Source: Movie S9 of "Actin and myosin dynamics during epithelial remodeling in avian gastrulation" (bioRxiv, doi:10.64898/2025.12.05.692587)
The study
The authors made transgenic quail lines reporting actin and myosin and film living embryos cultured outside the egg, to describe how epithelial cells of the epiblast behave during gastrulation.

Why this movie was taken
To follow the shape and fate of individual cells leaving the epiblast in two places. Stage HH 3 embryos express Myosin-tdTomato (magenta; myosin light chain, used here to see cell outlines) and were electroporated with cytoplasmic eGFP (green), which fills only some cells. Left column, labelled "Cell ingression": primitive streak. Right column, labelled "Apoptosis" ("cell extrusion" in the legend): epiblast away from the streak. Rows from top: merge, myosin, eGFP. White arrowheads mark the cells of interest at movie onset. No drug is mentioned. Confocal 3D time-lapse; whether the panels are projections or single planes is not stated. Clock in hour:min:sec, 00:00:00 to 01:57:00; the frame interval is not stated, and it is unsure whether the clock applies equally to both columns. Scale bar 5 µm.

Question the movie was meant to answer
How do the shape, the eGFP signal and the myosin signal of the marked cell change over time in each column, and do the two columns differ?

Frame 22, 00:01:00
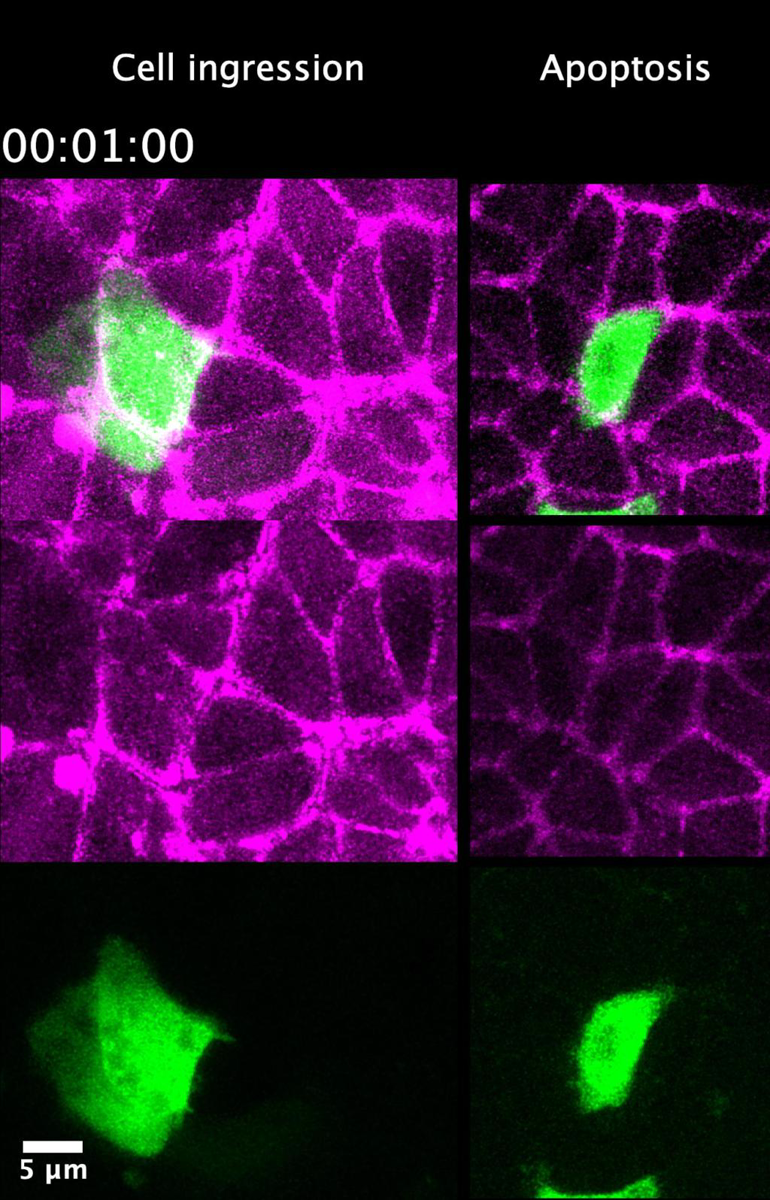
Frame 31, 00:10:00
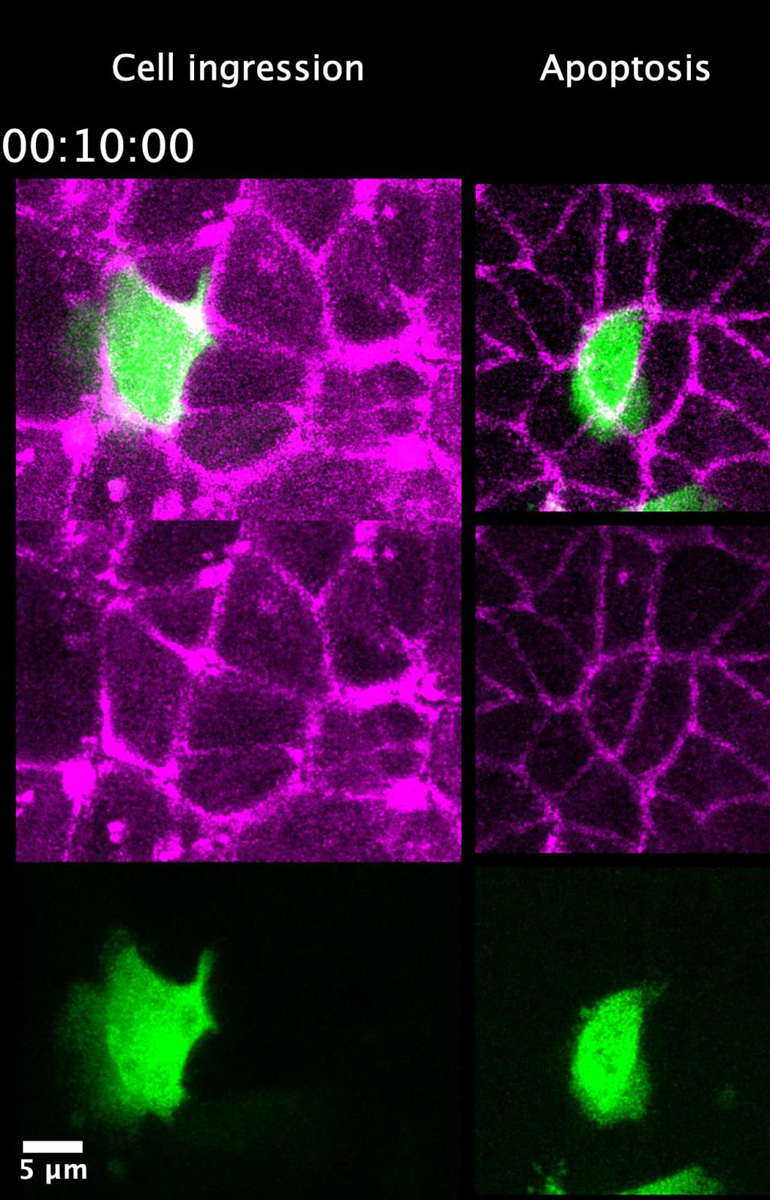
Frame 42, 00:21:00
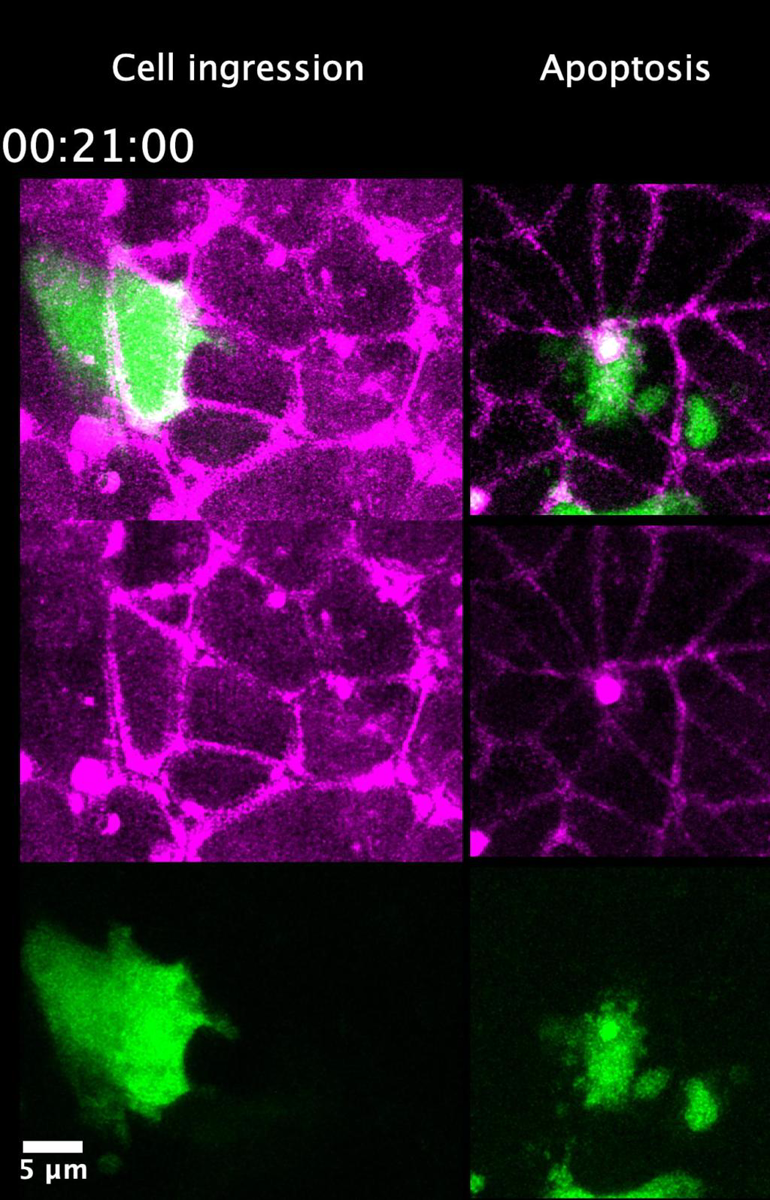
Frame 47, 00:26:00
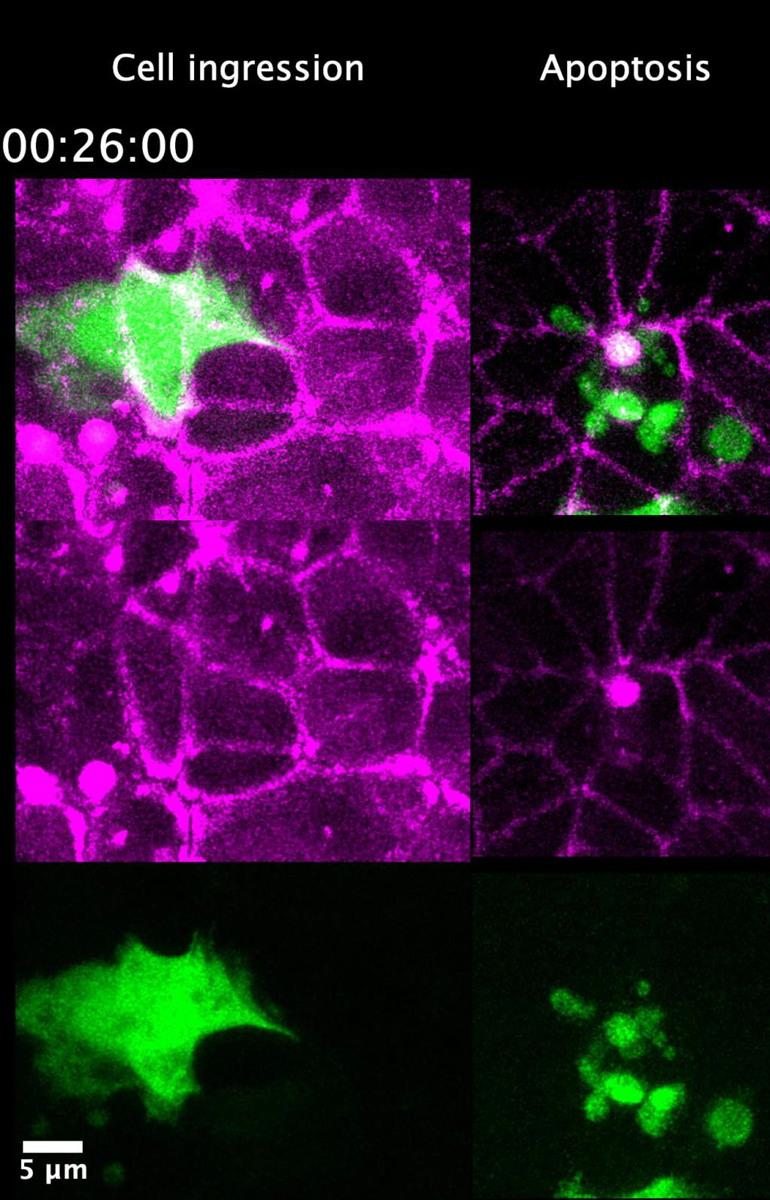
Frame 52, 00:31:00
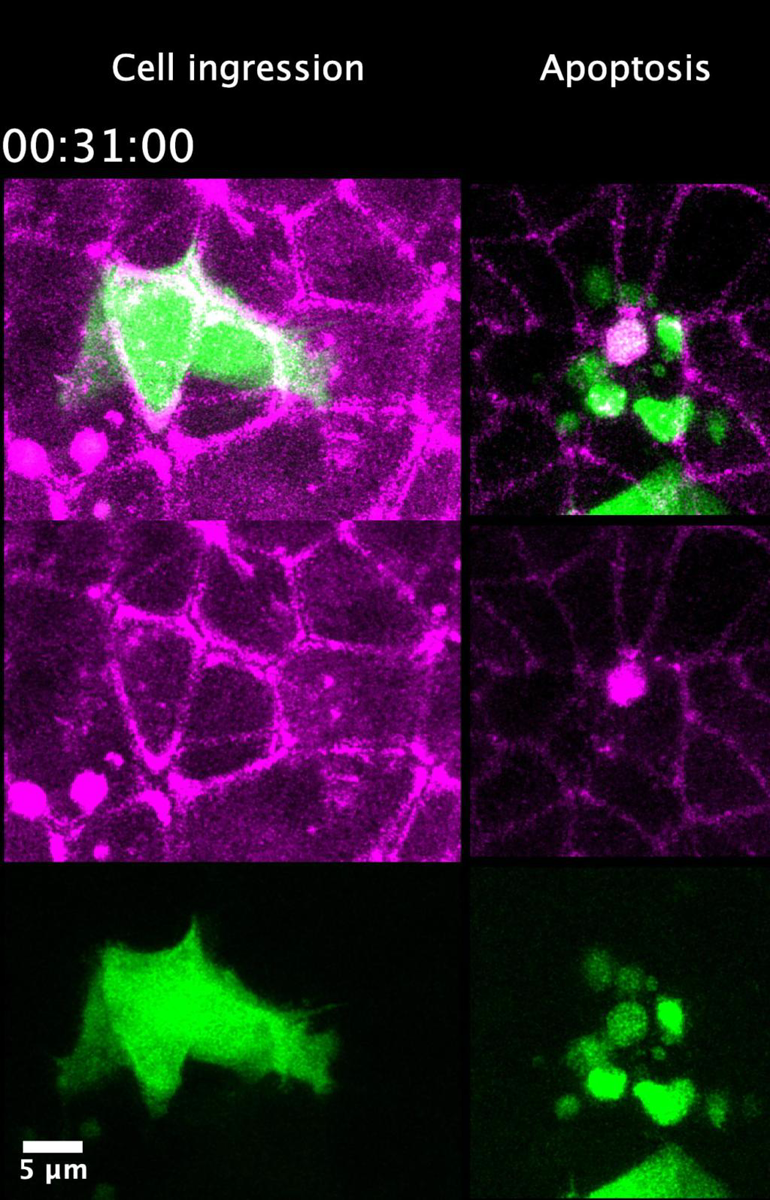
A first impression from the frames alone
Dying cell abruptly fills its own apex with a myosin meshwork that collapses into one focus. Seen: at 00:10 myosin is only a thin outline. At 00:11 a dense meshwork covers the already smaller apex while the body blebs, and within minutes it is a compact focus. Established: apoptotic extrusion models stress actomyosin rings in the dying cell and its neighbours, and caspase-activated ROCK drives blebbing. Inference: a fast contraction of the dying cell's own whole apical cortex may close its place in the sheet, a different geometry from the junction-bounded stepwise narrowing of the ingressing cell.

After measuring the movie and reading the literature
Dying cell fills its top with myosin
A dying cell in the early quail embryo fills its top surface with the motor protein myosin within about a minute and shrinks it to a dot, which the source paper already describes and prints for this same cell.

Not tested, and not testable here: whose myosin this is, and whether it drives the cell's exit. There is no mosaic labelling and no single-cell inhibition.

Epithelia lose cells in different ways. In the quail epiblast, cells entering the primitive streak narrow their tops slowly, while dying cells elsewhere leave within minutes. The first reader noted that the dying cell in Movie S9 fills its apex with myosin, which collapses to a spot.

The observation holds for this one cell. Over frames 22-31 the apex is 37-42 µm² with medial myosin at 38-48 grey levels. At 00:11 a speckled sheet of mean 196 covers 18-24 µm²; it is 12 µm² a minute later and about 9 µm² after two. No splice or gain step explains it, and only 7% of plaque pixels are saturated at onset. The cell's medial signal is slightly above its surroundings in all ten earlier frames, so the start may be less sudden than it looks.

Among seven events examined, whole-apex fill is clear in three (S9, S5, one camptothecin cell in S12), partial in S11, and not shown in three others from S12. In S5, medial myosin climbs from 29 to 211 in about 2.5 min while a neighbour stays at 6-18. A total-myosin proxy rises about 5-fold as the apex halves, so shrinkage alone is not enough.

Two measurements weaken the mechanism. In S5 narrowing begins together with the fill, not after it. In S11 the cell top sinks before myosin brightens, and the myosin peak lies just below the cell's top and then deeper. The left-column control was unreliable and does not exclude a mild medial rise in the ingressing cell. Contraction of the dying cell's own apical cortex remains the best reading, but an inference.

It is not new. The paper reports "sudden accumulation of actin and myosin across the entire apical surface in the form of a plaque, which abruptly contracted" and plots the area of 24 cells (Fig 3G-J). Supplementary Fig 3C prints this very cell; Supplementary Fig 5 compares rates; Fig 5C draws the model. Supplementary Fig 4C shows extrusions at zero in 4 of 4 caspase-inhibited embryos, which tests extrusion rather than the plaque.

Elsewhere, dying Drosophila amnioserosa cells show the same whole-apex myosin (PMC12402285), while the fly notum starts extrusion without a myosin rise (PMC9233712). Caspase-cleaved ROCK1 drives apoptotic contraction in mouse fibroblasts (PMC8087448).

Verdict: real, plausibly read, already reported; nothing new remains.

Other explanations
1) Deeper cortex or sinking apex seen in projection (about 12%). For: S11 depth and early fall of the cell top; S9's projection state is not given. Against: S5 fill spans a polygonal apex; Fig 4C shows plaques at apical level.
2) Closure begun by something else (adhesion loss, microtubule loss as in PMC9233712), with myosin following (about 20% for cause). For: narrowing and fill start together in S5; cell top falls first in S11. Against: steepest S5 signal rise is during narrowing.
3) Passive concentration as the whole story (about 5%). Against: 5-fold rise in the S5 proxy. The S9 rise is only approximate.
4) Neighbours' purse string (about 5%). Against: fill, not ring. For: one S12 event looks ring-like; the paper reports a later neighbour increase; lying inside the eGFP footprint is a weak test because the spread body lies below.
5) Splice, gain or saturation (under 2%): excluded at onset.
The cause and origin percentages answer different questions and do not sum to 100.

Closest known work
Nearest is the source preprint 10.64898/2025.12.05.692587 (opened): same cell, same phenomenon, same contrast, same interpretation. Nothing is left as new.
PMC12402285 (opened by passages): Drosophila amnioserosa; medioapical myosin stabilises in the dying cell and late spans the whole apical cortex, no supracellular ring. Same geometry; different organism, pulsatile tissue.
PMC9233712 (opened by passages): Drosophila notum; extrusion starts without a clear medio-apical or junctional myosin rise, microtubule loss first. The counter-case.
PMC8087448 (opened by passages): caspase-cleaved ROCK1 needed for forceful apoptotic contraction in mouse fibroblasts.
PMC10171865 (abstract only): mouse ingression, not apoptosis. The paper's ref 50 (avian neural tube apoptosis) was not found in PMC.

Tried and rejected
Splice, gain step, repeated frames at 31-32: rejected. First S9 watershed mislabelled the cell after frame 32; replaced. First S5 box was on the cell edge; replaced by a centred box. S5 half-maximum sizing failed at frames 64-67 and those values were dropped; before and after use different edge rules.
Left-column control was run but is weak: the tracked area jumps from 6 to 250 µm², so the cell identity is unreliable. Medial signal is mostly 85-119 v 72-97 in other cells; it reaches 1.6x (2.4 SD) at frame 88, and the one high value (183 at frame 61) comes from a 6 µm² region. So a mild medial rise in the ingressing cell is not excluded, and the clean contrast between columns rests on viewing and the paper's counts. Blebbing-first was considered and not claimed.

